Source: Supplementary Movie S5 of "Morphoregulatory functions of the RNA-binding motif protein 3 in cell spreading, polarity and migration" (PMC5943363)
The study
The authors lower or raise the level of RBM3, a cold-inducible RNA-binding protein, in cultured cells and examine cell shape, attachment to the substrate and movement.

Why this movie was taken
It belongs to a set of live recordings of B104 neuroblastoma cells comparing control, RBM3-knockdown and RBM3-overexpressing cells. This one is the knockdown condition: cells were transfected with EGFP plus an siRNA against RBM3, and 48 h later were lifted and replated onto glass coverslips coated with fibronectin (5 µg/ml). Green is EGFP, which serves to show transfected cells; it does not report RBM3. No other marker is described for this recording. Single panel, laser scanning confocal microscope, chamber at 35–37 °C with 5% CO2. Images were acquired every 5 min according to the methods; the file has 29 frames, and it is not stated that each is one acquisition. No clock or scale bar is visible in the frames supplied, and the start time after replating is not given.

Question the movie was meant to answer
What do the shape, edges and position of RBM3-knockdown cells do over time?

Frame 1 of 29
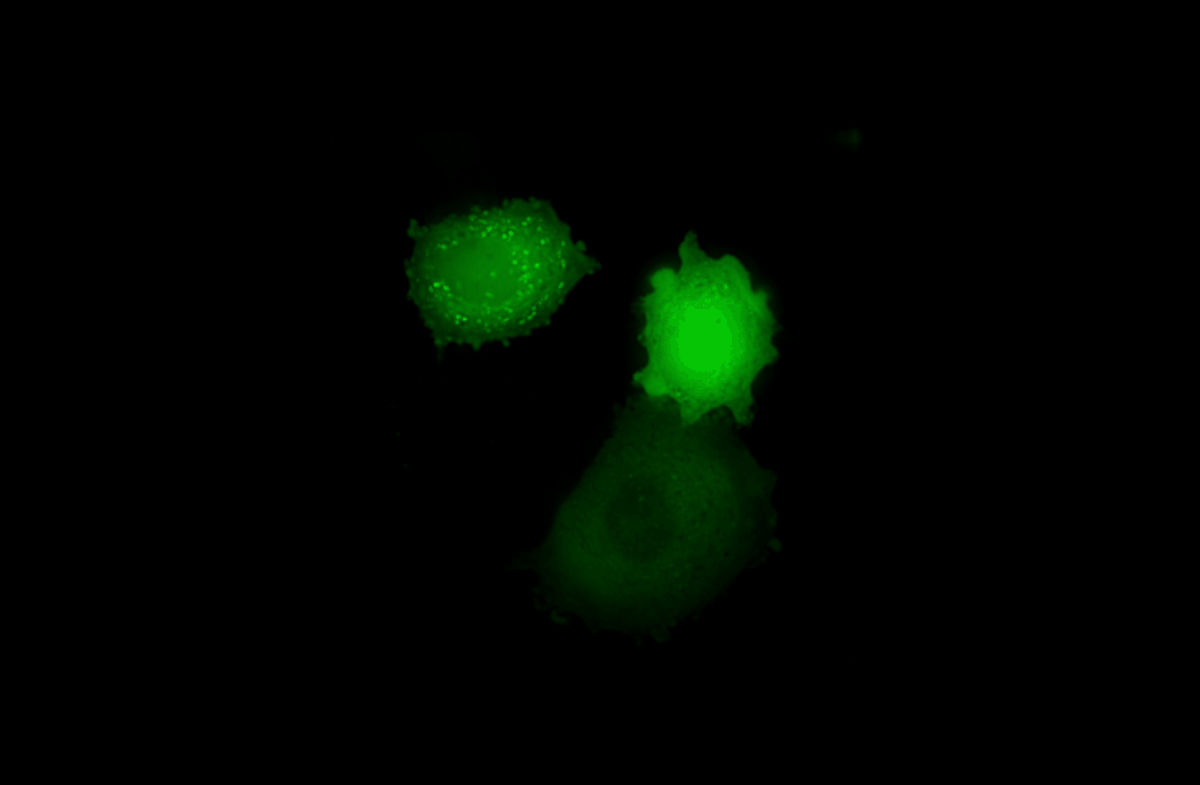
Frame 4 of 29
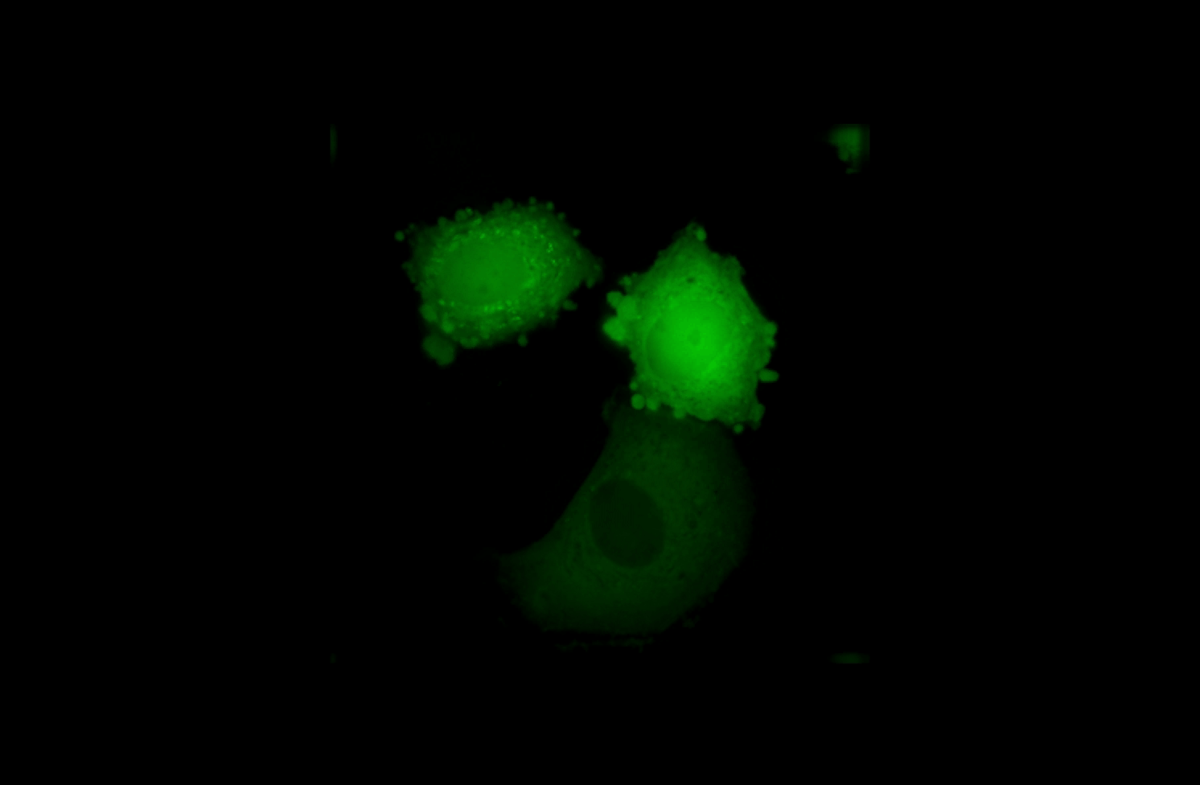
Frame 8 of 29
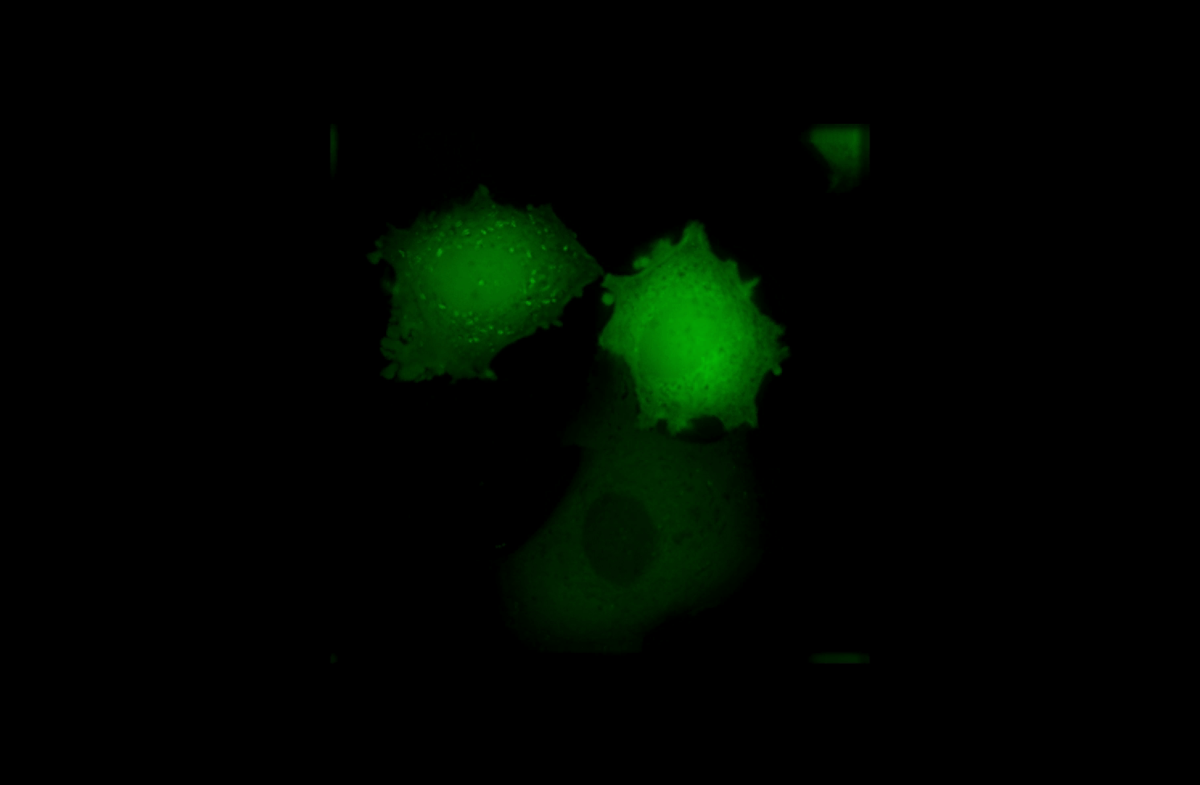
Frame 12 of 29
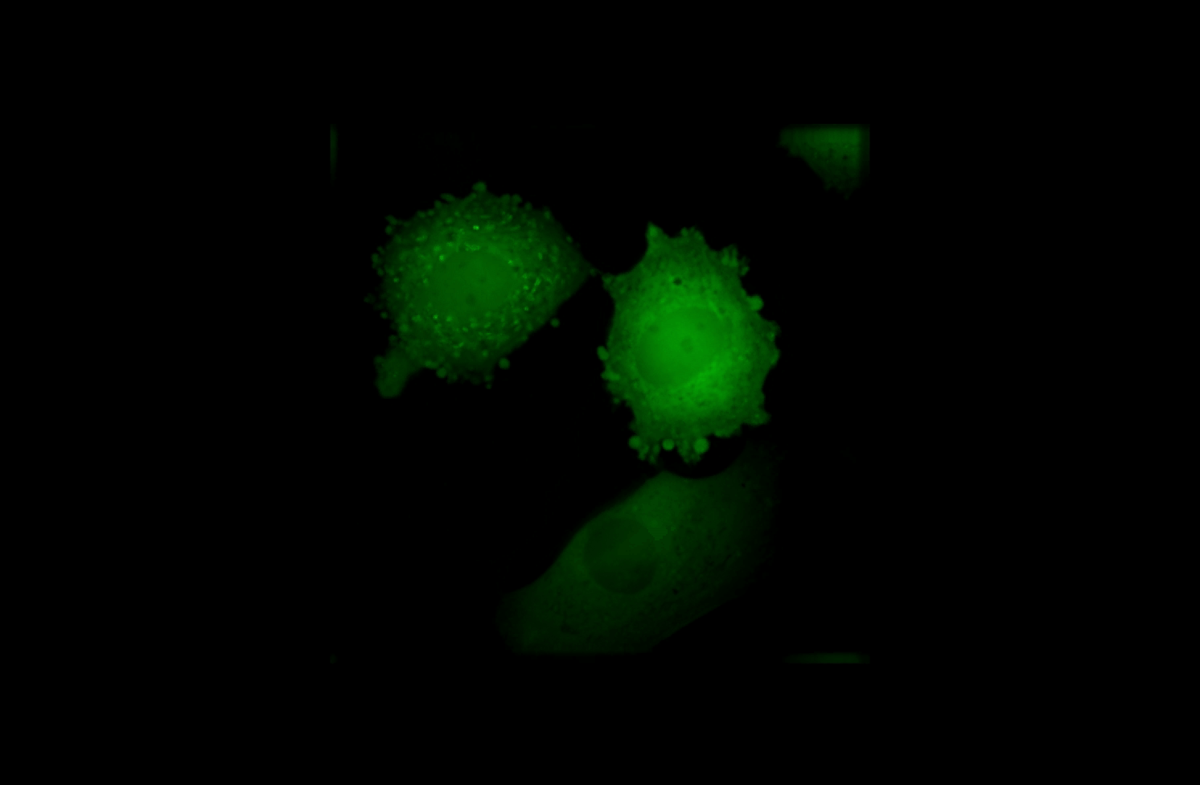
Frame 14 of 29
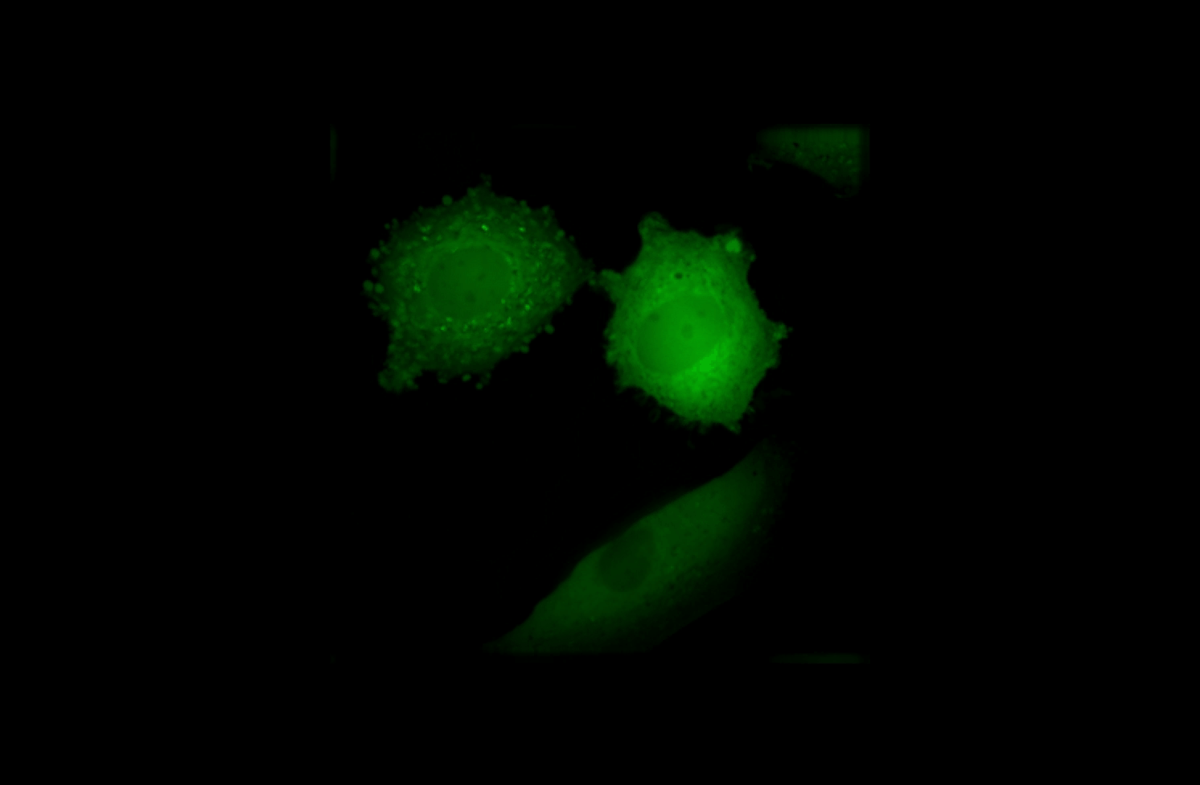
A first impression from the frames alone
The faint cell's nucleus excludes the signal, so it may be weakly transfected or an untransfected, autofluorescent cell. Seen: the faint cell's nucleus is clearly darker than its cytoplasm in nearly every frame. The bright cell's nucleus is as bright as its cytoplasm, or brighter, in the early frames and only moderately darker later. Known: free EGFP is small enough to enter nuclei and usually fills them, whereas flavin autofluorescence is mostly mitochondrial and cytoplasmic and leaves the nucleus dark. Inference: some or all of the faint cell's signal may be autofluorescence. If so, the cell that contracts smoothly, releases and respreads may not be a knockdown cell, and the contrast with the two blebbing cells becomes an unplanned comparison within the field. Alternatives are thin geometry, a nucleus that fills little of the optical section, or weak EGFP expression on a cytoplasmic background.

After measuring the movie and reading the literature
A dim cell's dark nucleus proves nothing about transfection
One dim cell really does have a nucleus darker than its surroundings, but several EGFP-labelled cells in the paper's other movies look the same, so the dark nucleus alone cannot show that this cell missed the transfection.

Two tests the claim needs cannot be run: there are no untransfected cells at the same settings, and no spectrum or stain of this field. What can be tested is whether a dark nucleus is a reliable sign that a green cell lacks EGFP. It is not.

Seen: the faint cell's nucleus is darker than the cytoplasm around it in 7 of 7 frames measured, at 69-88%, with a sharp edge. It still holds 23-34 grey levels against a background near zero. The two blebbing neighbours start with brighter nuclei and end near equality; the left cell finishes at 0.91-0.95.

The same appearance occurs elsewhere. With hand-placed nuclei, 4 of 5 scored cells in control S2 and 2 of 5 in knockdown S4 have clearly dark nuclei; another S4 cell is weakly dark. Four of these six reach detector saturation when rounded. One S2 cell has a nucleus at about 90 inside cytoplasm peaking near 183, far above the dimmest objects in that movie. The faint cell also carries about 50-65% of the left cell's light, and its cytoplasm looks smooth with dark holes, unlike the mitochondrial autofluorescence described in PMC3471854.

Results against my reading: the three brightest or most compact scored cells do not have dark nuclei (1.13-1.27, one partly saturated). Dark nuclei therefore accompany dimmer cells, as a cytoplasmic autofluorescent background under weak EGFP would predict. Thinness alone does not fit either, since that S2 cell has its lowest ratio when most compact. Texture statistics are inconclusive. EGFP is normally equal in both compartments (PMC2843706). The movie legend speaks of 'a separate pair' of knockdown cells, so the authors may not have counted this third cell. Moderate EGFP remains the most likely identity, about 75%; the cause of the dark nucleus is untested.

The proposed internal control needs a second step, absence of siRNA, which EGFP cannot report. Blots show virtually complete knockdown in siRNA-treated cultures (Fig. S2), so an EGFP-negative cell would probably be depleted too, although Fig. S4b shows some escapers. Depleted cells are reported as large and spread (Fig. 2m); this cell is, apart from a passing elongation.

Two labelling problems were noticed: Fig. 3e is captioned as S5 but resembles S4, and S1 appears to be the S2 field although the legend calls S2 separate.

Verdict: a true observation about one cell, an inference that does not follow from it, and low interest.

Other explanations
Weak EGFP plus a real cytoplasmic autofluorescent background: about 15%. For: dark nuclei go mostly with dimmer cells (0 of 3 brightest or most compact scored cells). Against: S2 B, frame 20. Not excluded. 
Autofluorescence only, untransfected: about 7%. For: dark nucleus, lowest brightness per pixel, legend says 'pair'. Against: half the light of an EGFP neighbour, diffuse rather than mitochondrial texture, no comparably faint cells found at 40x gain (cell density unknown). The texture tails in a check are weak evidence: bright and dark tails are nearly equal, skew about 0. 
Other, including black-level clipping or an unusual EGFP distribution: about 3%. Clipping is small: raising 24/34 to 0.9 needs about 66 extra grey levels. 
No siRNA in this cell: a separate question EGFP cannot answer. Blots show virtually complete knockdown in the siRNA population (Fig. S2), so even an EGFP-negative cell would probably be depleted; yet Fig. S4b shows some escape.

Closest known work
PMC2843706 (opened, passages) is nearest: EGFP alone is equally distributed between nucleoplasm and cytoplasm. Same: the reference measure. Differs: the faint cell reads 0.69-0.88. Left as new: only the descriptive point that EGFP-labelled B104 cells in these movies vary from about 0.5 to above 1. 
PMC3471854 (opened, passages): mitochondrial autofluorescence in GFP filters, mainly in Leishmania with mammalian precedents cited; asks for unlabelled controls. Same concern; here the signal is diffuse. 
PMC12356907 (opened, passages): nucleus/cytoplasm dry-mass density ratio 0.8 +/- 0.1; not an EGFP measurement. 
PMC5943363 (source, opened): no such measurement found.

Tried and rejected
Automatic nuclear segmentation failed in 12 of 29 frames and gave partial outlines elsewhere. A check returned nothing. Fixed-disc tracking lost the faint nucleus in frames 13-16 (false 0.04-1.41). Automatic centres in a check fell on edges for S2 A and C and sought minima for the others; superseded by hand-placed centres, where S2 D frame 13 missed the cell and is discarded. A check's 'darkest core' is not nucleus-specific. Scoring was not blind and round, edge-cut or unresolved cells were left out. My first draft said flattening explains the dark nucleus; the per-cell count weakened that and I lowered it. Absolute brightness not compared between movies. Five searches listed no paper on EGFP N/C against spreading.

